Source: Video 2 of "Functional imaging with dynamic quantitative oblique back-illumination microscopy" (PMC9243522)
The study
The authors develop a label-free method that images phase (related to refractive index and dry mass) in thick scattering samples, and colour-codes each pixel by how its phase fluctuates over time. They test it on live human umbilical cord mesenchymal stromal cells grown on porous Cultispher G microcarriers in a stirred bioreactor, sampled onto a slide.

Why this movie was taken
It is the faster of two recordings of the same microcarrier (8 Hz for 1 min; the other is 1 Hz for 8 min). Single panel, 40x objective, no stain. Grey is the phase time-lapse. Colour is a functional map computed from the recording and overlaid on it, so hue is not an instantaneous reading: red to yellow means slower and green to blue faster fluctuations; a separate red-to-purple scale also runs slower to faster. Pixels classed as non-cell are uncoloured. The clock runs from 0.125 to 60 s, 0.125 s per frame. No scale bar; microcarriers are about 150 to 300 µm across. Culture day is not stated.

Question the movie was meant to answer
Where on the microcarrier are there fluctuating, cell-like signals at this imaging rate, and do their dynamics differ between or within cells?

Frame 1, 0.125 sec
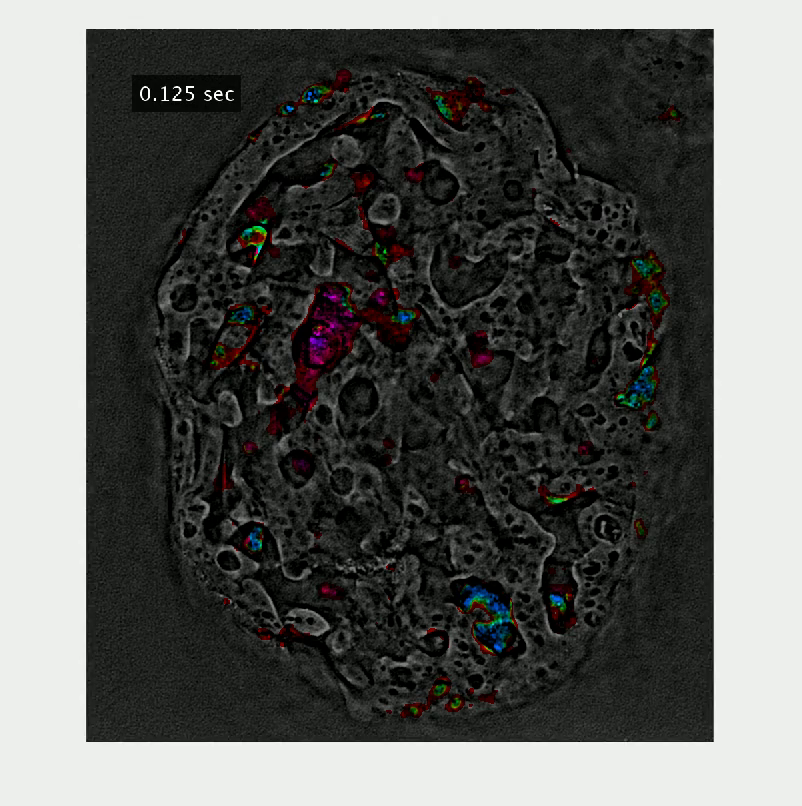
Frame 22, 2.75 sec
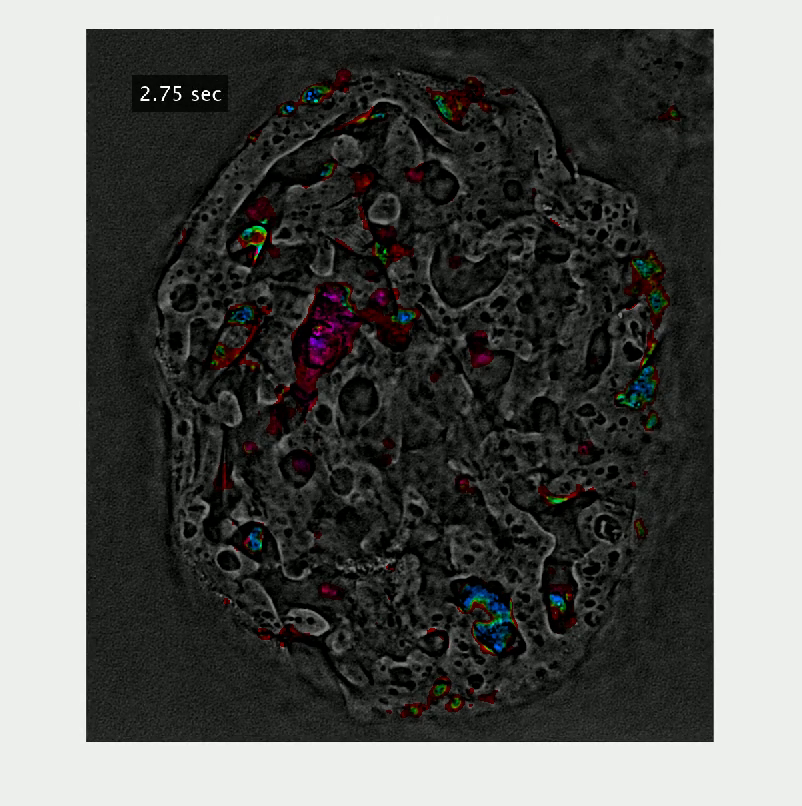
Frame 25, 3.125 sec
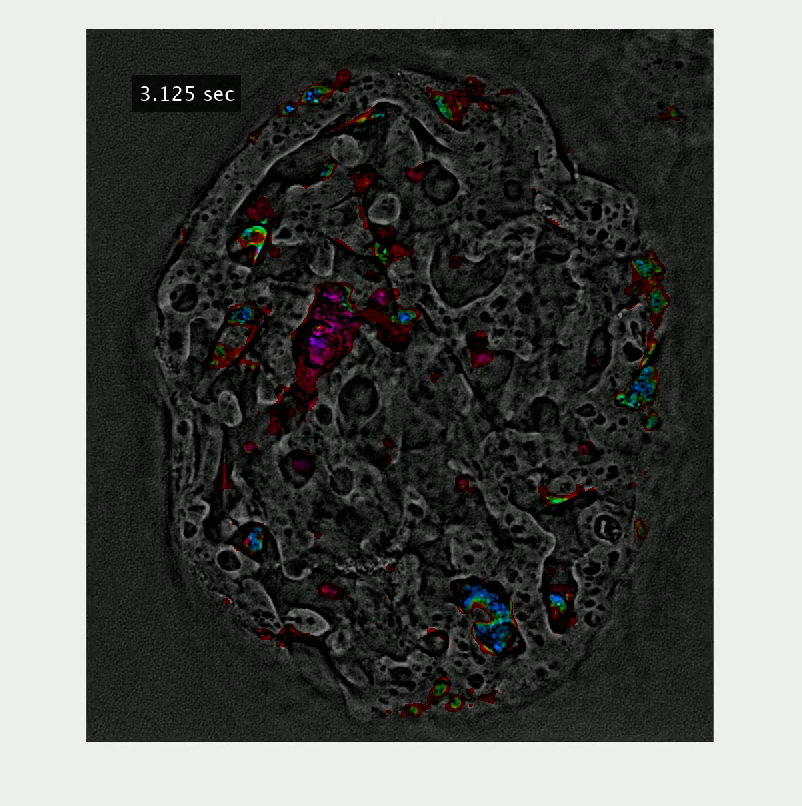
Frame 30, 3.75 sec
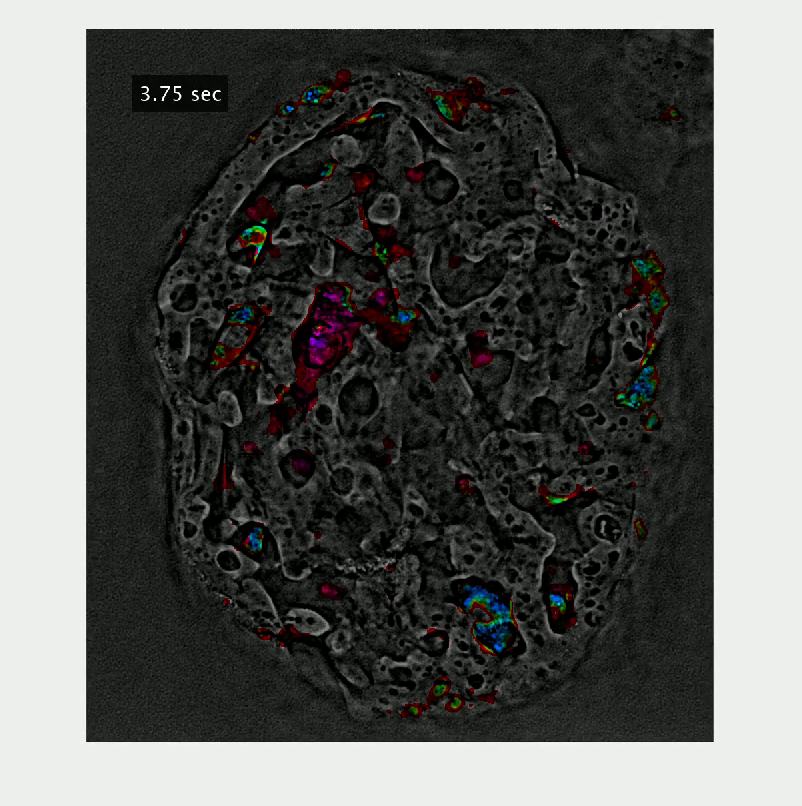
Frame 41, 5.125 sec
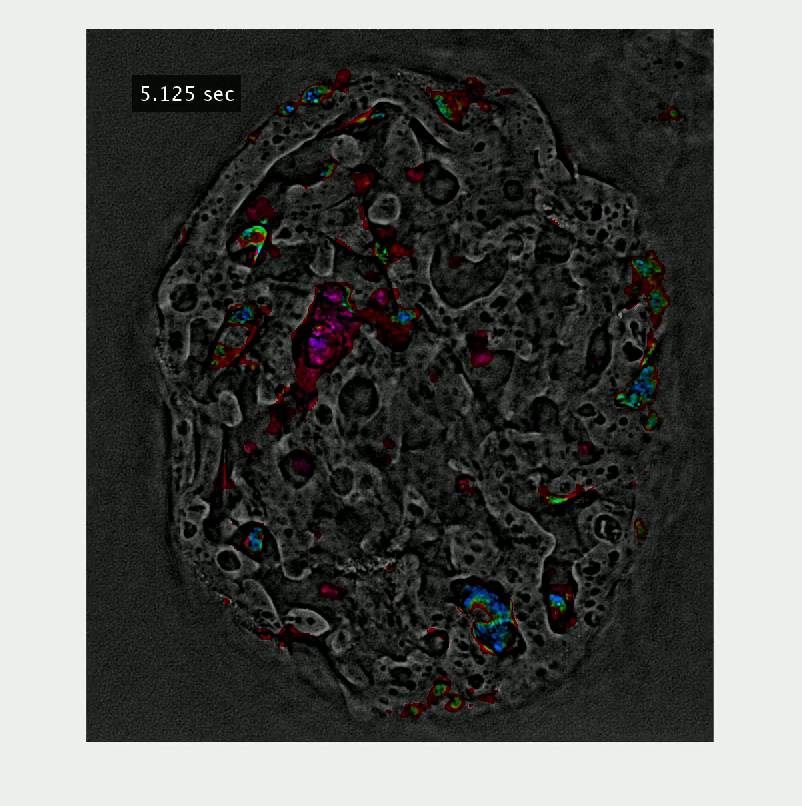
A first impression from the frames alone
The largest visible grain movements coincide with bodies mapped on the separate scale, all inside the bead. Seen: grains visibly redistribute or wander by about 1 to 2 µm (approximate, from the nominal bead size) mainly in these bodies, while main-scale patches on the rim and in other pores show only faint flicker. The clear separate-scale signal is confined to the interior. Inference: this may be a distinct class of material rather than a point on one activity continuum, such as rounded or dying cells with a loosened cytoskeleton, or trapped fragments, as against anchored cells whose organelles are held in an intact cytoskeleton. If so, label-free fluctuation could separate cell condition inside an opaque carrier. The map is computed from the same recording, so large motion may itself have placed these pixels on that scale; the link is not independent proof of a cell state.

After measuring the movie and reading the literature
Loosest grains lie in purple-mapped bodies
On one porous bead carrying stem cells, the four bodies picked out on the authors' second (red-purple) scale do contain grains that really wander, but in the authors' other recording of the bead only one of the four is still moving, so whether they are a second kind of cell or loose material is open.

What the grains are, and why they move, is untested: there is no viability stain, z-stack or cell-free bead. What can be checked is whether they move, and whether the same bodies recur.

They move. Over 5 s bare bead keeps 0.99 of its pattern and nine main-scale bodies 0.96-0.99, while the four named bodies keep 0.90, 0.81, 0.88 and 0.63. A scan blind to colour finds 95% of the 500 most changed pixels on the separate scale. Tracked grains in the elongated patch spread further than in a frozen copy with bead noise, and the tracker recovers simulated walks. Excursions are about 1.4-2.8 um against 0.5-1.0 um. One pore grain diffuses at about 0.02-0.03 um2/s.

The rule is not general. In 13 of 18 separate-scale components the pattern decays faster than in any of 22 main-scale components; in 5 it does not. Main-scale bodies also occupy inner pores. And because the map is computed from this motion, part of the overlap is built in. Amplitude is not the whole story: bodies of SD 8.8 and 9.5 carry different scales, and low-frequency spectra are flatter in 5 of 5 separate-scale than in 9 of 9 main-scale bodies, narrowly.

The 1 Hz movie of the same bead registers at equal scale. The elongated patch is again separate-scale with moving grains. The other three are dim and quiet. For the middle body and the round pore the surroundings match as well as bare bead does, so a gross focus change is not evident. Around the rounded body the surroundings changed, so it does not count. Against a special status, 9 of 22 main-scale components also dim and 4 are quiet at 1 Hz. That leaves two clean disappearances.

My inference is two things under one colour: a cell-sized body with loose, mostly caged grains, and transient material in or near pores. A small axial shift, or an active cell as the authors propose, is not excluded.

The paper reports both populations and shows the patch at both rates in Fig. 4b, reading the second as a unique, possibly more metabolically active cell type more evident at high rate. It does not track grains or discuss debris or death. Other work links phase fluctuation to diffusion and actin, and reports dead cells as either higher in frequency (cited) or nearly silent. So death cannot be read from motion here. This is a modest addition from one bead.

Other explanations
1. Metabolically more active cell (authors' reading). For: patch cell-sized, strongly fluctuating, seen at both rates. Against: no metabolic test; poorly suited to single grains absent later. About 35% for the patch, 15% for the small bodies.
2. Focus or depth: the small bodies belong to cells in focus only at 8 Hz; sectioning about 2 um. For: 9 of 22 main-scale components also dim by at least 10 grey levels and 4 of 22 are quiet at 1 Hz; the rounded body's surroundings differ. Against: surroundings of the other two match. About 30%.
3. The map follows motion amplitude alone. For: strong overlap. Against: a body of SD 8.8 maps green-blue and one of SD 9.5 maps separate; 5 of 18 separate-scale components do not decorrelate more than main-scale. About 20%.
4. The 1 Hz rate hides the bodies. This is the authors' account for the second population. Against: in 2 clean cases the mean phase object itself is dimmer or missing. About 10%.
5. Noise, drift, codec or splice: bare bead 0.99, frozen-copy control. Under 3%.

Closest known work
Nearest: PMC9243522 (source, opened): same bodies and two classes, read as phenotypes. Left as new: measured grain wandering in 4 bodies, and that 2 of them (3 with the confounded one) are missing in the companion recording.
PMC5018886 (opened): label-free phase correlation maps give diffusion coefficients and respond to cytochalasin D; same link of phase fluctuation to grain diffusion and actin, in other cells and without porous carriers.
PMC11934154 (opened): dynamic OCT separates viable from necrotic layers by mean frequency, checked by stains; cites a D-FFOCT study (not opened) in which dead HeLa cells had higher mean frequency.
PMC7429964 (opened): dye-marked dead cells show very weak dynamic signal, the opposite direction.
PMC10925023 (opened): DqOBM of bacteria; contributing processes, motility included, not distinguished.
PMC9047449 (search abstract only): phase imaging of apoptosis and necrosis.

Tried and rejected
Against my reading: (a) 5 of 18 separate-scale components do not decorrelate more than main-scale ones, so 'separate scale = wandering grains' is too broad. (b) Non-recurrence is not exclusive: at 1 Hz 15 of 18 separate-scale components have SD below 6.7 and 14 of 18 dim by at least 10, but so do 4 and 9 of 22 main-scale ones. The longer 1 Hz recording also favours slow drift, so SD is not strictly comparable between movies. (c) The rounded body's surroundings changed between movies. (d) About half of the 6000 least-retained pixels are uncoloured.
Rebuilding the phasor from display brightness did not separate the classes (median angles 45-52 degrees), so the clipped display cannot test 'no mixture'.
Death from the size of D: rejected. MSD at 20-40 s in small bodies rests on very few tracks and is not used. The right upper rim has dim main-scale grains whose apparent MSD (0.48 px2 at 3 s) exceeds the frozen floor, so main-scale motion is small, not nil.

